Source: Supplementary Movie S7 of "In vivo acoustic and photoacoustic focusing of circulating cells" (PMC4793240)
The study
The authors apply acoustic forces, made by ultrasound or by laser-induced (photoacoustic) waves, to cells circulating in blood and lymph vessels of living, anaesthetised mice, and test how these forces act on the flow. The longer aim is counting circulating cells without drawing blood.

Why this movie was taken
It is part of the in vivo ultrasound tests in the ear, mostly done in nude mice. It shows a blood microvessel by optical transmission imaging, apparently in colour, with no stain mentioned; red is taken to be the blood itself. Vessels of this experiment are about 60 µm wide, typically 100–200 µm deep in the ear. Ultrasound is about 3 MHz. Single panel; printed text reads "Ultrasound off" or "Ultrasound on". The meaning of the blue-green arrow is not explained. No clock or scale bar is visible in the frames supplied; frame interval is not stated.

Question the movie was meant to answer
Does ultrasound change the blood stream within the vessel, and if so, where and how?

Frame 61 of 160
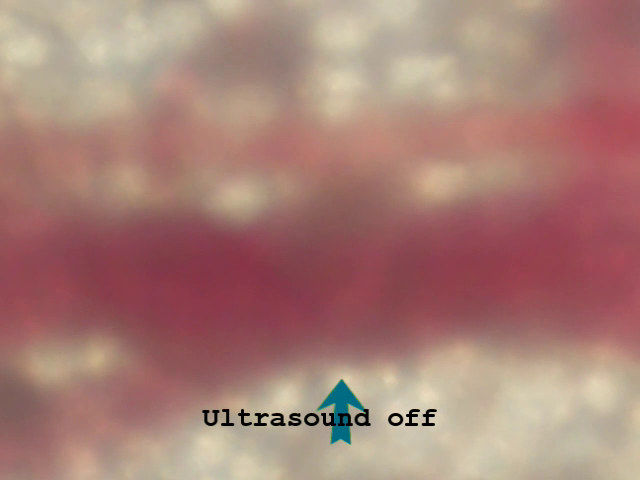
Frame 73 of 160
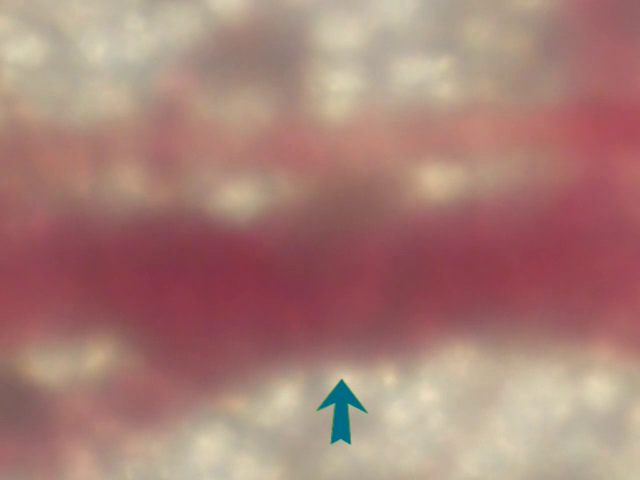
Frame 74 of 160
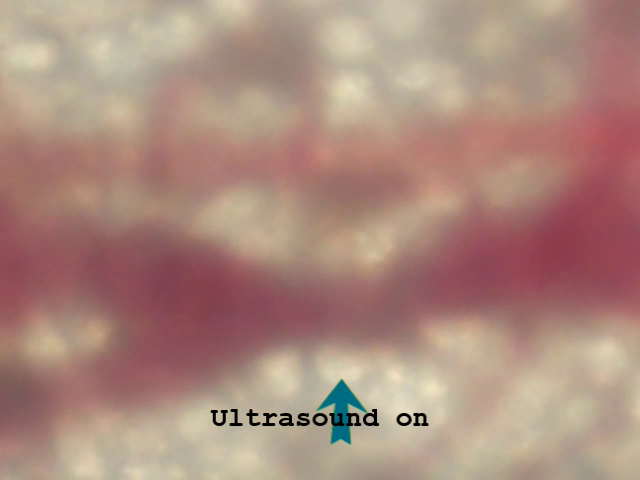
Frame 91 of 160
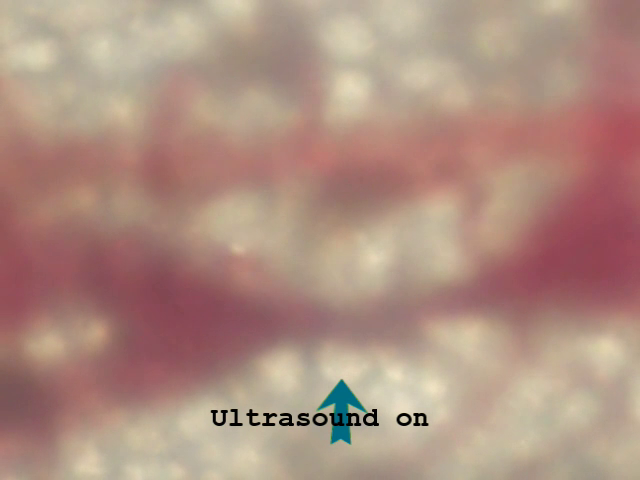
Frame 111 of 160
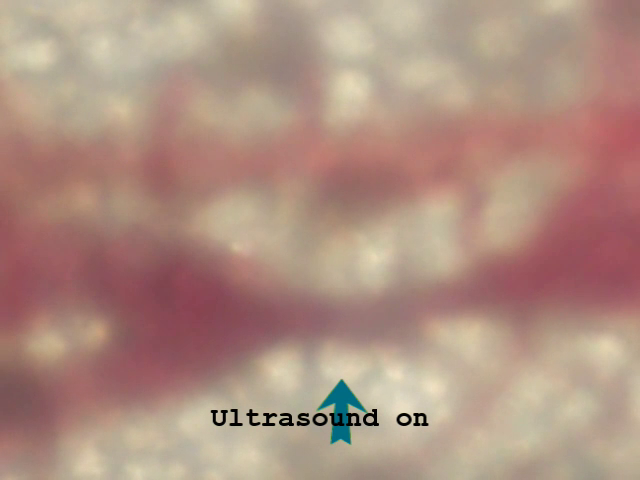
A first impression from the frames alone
The column narrows and pales together, with tissue closing in, which looks more like local lumen loss than focusing of cells. Frames: by frame 74 the column is a little over half its baseline width. By frame 87 it is thinner and paler still, and pale tissue occupies ground that was blood. Nothing in the trunk becomes clearly denser than before the sound. Knowledge: red cells focused sideways in a rigid tube should give a thinner but darker core and leave the surrounding tissue in place. Inference: acoustic radiation pressure on the tissue, venular collapse or active constriction may contribute as much as any force on single cells, or more. Frames 73 to 74 are probably a cut, so the initial change may partly reflect altered focus or holding. The further narrowing from 74 to 87 occurs while tissue landmarks hold still and is the stronger evidence.

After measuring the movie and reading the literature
Blood thins and pales, not packs, under ultrasound
In one mouse ear vessel under ultrasound, the red stream opposite the arrow becomes both thinner and paler and loses most of its red colour, which does not fit cells simply being packed into a denser thread at unchanged supply, but the movie cannot show whether the vessel itself closed.

What cannot be tested comes first. No file shows a labelled wall, plasma or cell speed, and this movie holds one vessel, one spliced transition and no return to sound off. It cannot prove that the lumen closed.

The paper offers it as red cells gathered to the middle of an ear vessel of unchanged diameter. Such a stream should be thinner and denser. Here (1 of 1 vessel) the column opposite the arrow shrinks from about 125 to 68 px across frames 73-74, and to 48 px by frame 91, while peak redness falls from 0.75 to 0.44 to 0.24. Redness summed across it falls to 33%, then 11% of baseline, against 1% scatter before sound. No third of the trunk becomes clearly redder. Centring cells can at most about halve line density at unchanged flux (established mechanics), so blood content at this point fell. In glass, ultrasound instead gave a darkened core between fixed walls.

The tissue part is weaker than first written. The 73-74 step is a splice with changed tissue colour and a sharper left blob. Across it upper landmarks move 6-7 px down and two lower ones 24-35 px up, but other lower patches disagree. In the continuous run 74-87 landmarks hold, and specks are uncovered in place as red recedes. This counts against tissue moving in sideways, and does not separate a flattened vessel from one filled with clear plasma. Later 'on' footage is looped.

In Movie S8, one further vessel, a segment loses red over about 20 frames with no splice found and under half a pixel of typical tissue motion. Loss of red repeats there; tissue closing in does not.

I give 50% to lumen loss, mostly passive flattening in depth, 30% to cell exclusion with reduced supply, 15% to refocus or repositioning as the main cause, and 5% to the paper's packed stream. Increased flicker in the columns with sound on warns against assuming that flow stopped.

The source reports the narrowing but states the opposite cause. Its Fig. 4a walls are drawn dashed lines at about the off width, with pale texture on both sides. Known neighbours are vessel collapse under a pressed transducer (PMC6610233) and deformation or constriction during microbubble sonication (PMC9800738). What remains new is a measured caution about one published example: width and redness fall together.

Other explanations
1. Cells excluded from an open, plasma-filled lumen with reduced red-cell supply: about 30%. For: tissue texture uncovered in place, still tissue in S8, and S1 shows ultrasound can concentrate cells in glass (core green 134 to 123 and 135 to 118, flank 137 to 143). Against: no denser core or packing upstream; the left column also falls to 0.74.
2. Refocus, reposition or tilt at the splice as main cause: about 15%. For: frame jump, unequal landmark shifts, sharper left blob, changed tissue colour. Against: the further threefold fall from 0.33 to 0.11 while landmarks hold.
3. Lateral focusing at constant diameter and supply (the paper's reading): about 5%. Against: peak and integral both fall. The redness index is uncalibrated, so not excluded outright.
4. Noise, exposure or compression: 1% off-period scatter and a near-steady upper vessel argue against it.

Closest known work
Nearest opened: PMC6610233 (passages): pressing a transducer on human arm or hand makes vessel blood signal shrink and vanish as vessels buckle and collapse. Same: local loss of blood signal. Differs: deliberate pressing, human, photoacoustic. PMC9800738 (passages): mouse skinfold vessels deform, constrict or dilate within 30 s of 1-3 MPa sonication with microbubbles. Differs: bubbles, higher pressure. PMC4793240 (source, passages opened): same event read as focusing. Abstract only: PMC7605868 (bubble pushes soft gel), PMC8956268 (microbubbles moved in zebrafish vessels). Left as new: only the measurement that, in this published example, redness falls with width. No critique of the claim was found in eight searches (25-27, 32-34, 36, 39), limited to open papers.

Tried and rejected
Wedge-edge template matching gave 8-50 px 'motion' because templates held the moving red edge or hit the search limit; replaced by small specks. A 14-px search failed for lower landmarks across the splice; wider search gave mixed results. Speck identity between off and on was not established (scores 0.64-0.81 at scattered offsets). Flicker inside the red columns rises with sound on, so cells may still be moving; it is not a speed, and gives no support to stopped flow. Left-column half-width rises from 113 to 134 px at the splice, contrary to a uniform narrowing. S8 control trunk dips about 10% during onset and recovers; by frame 200 S8 tissue residuals reach 0.8 px at the 90th percentile. S10 is contaminated by arrows from frame 64, and its gap starts by eye before the 'on' label. S9 gave no clear change. The upper vessel's late rise to 1.2-1.4 is unexplained.

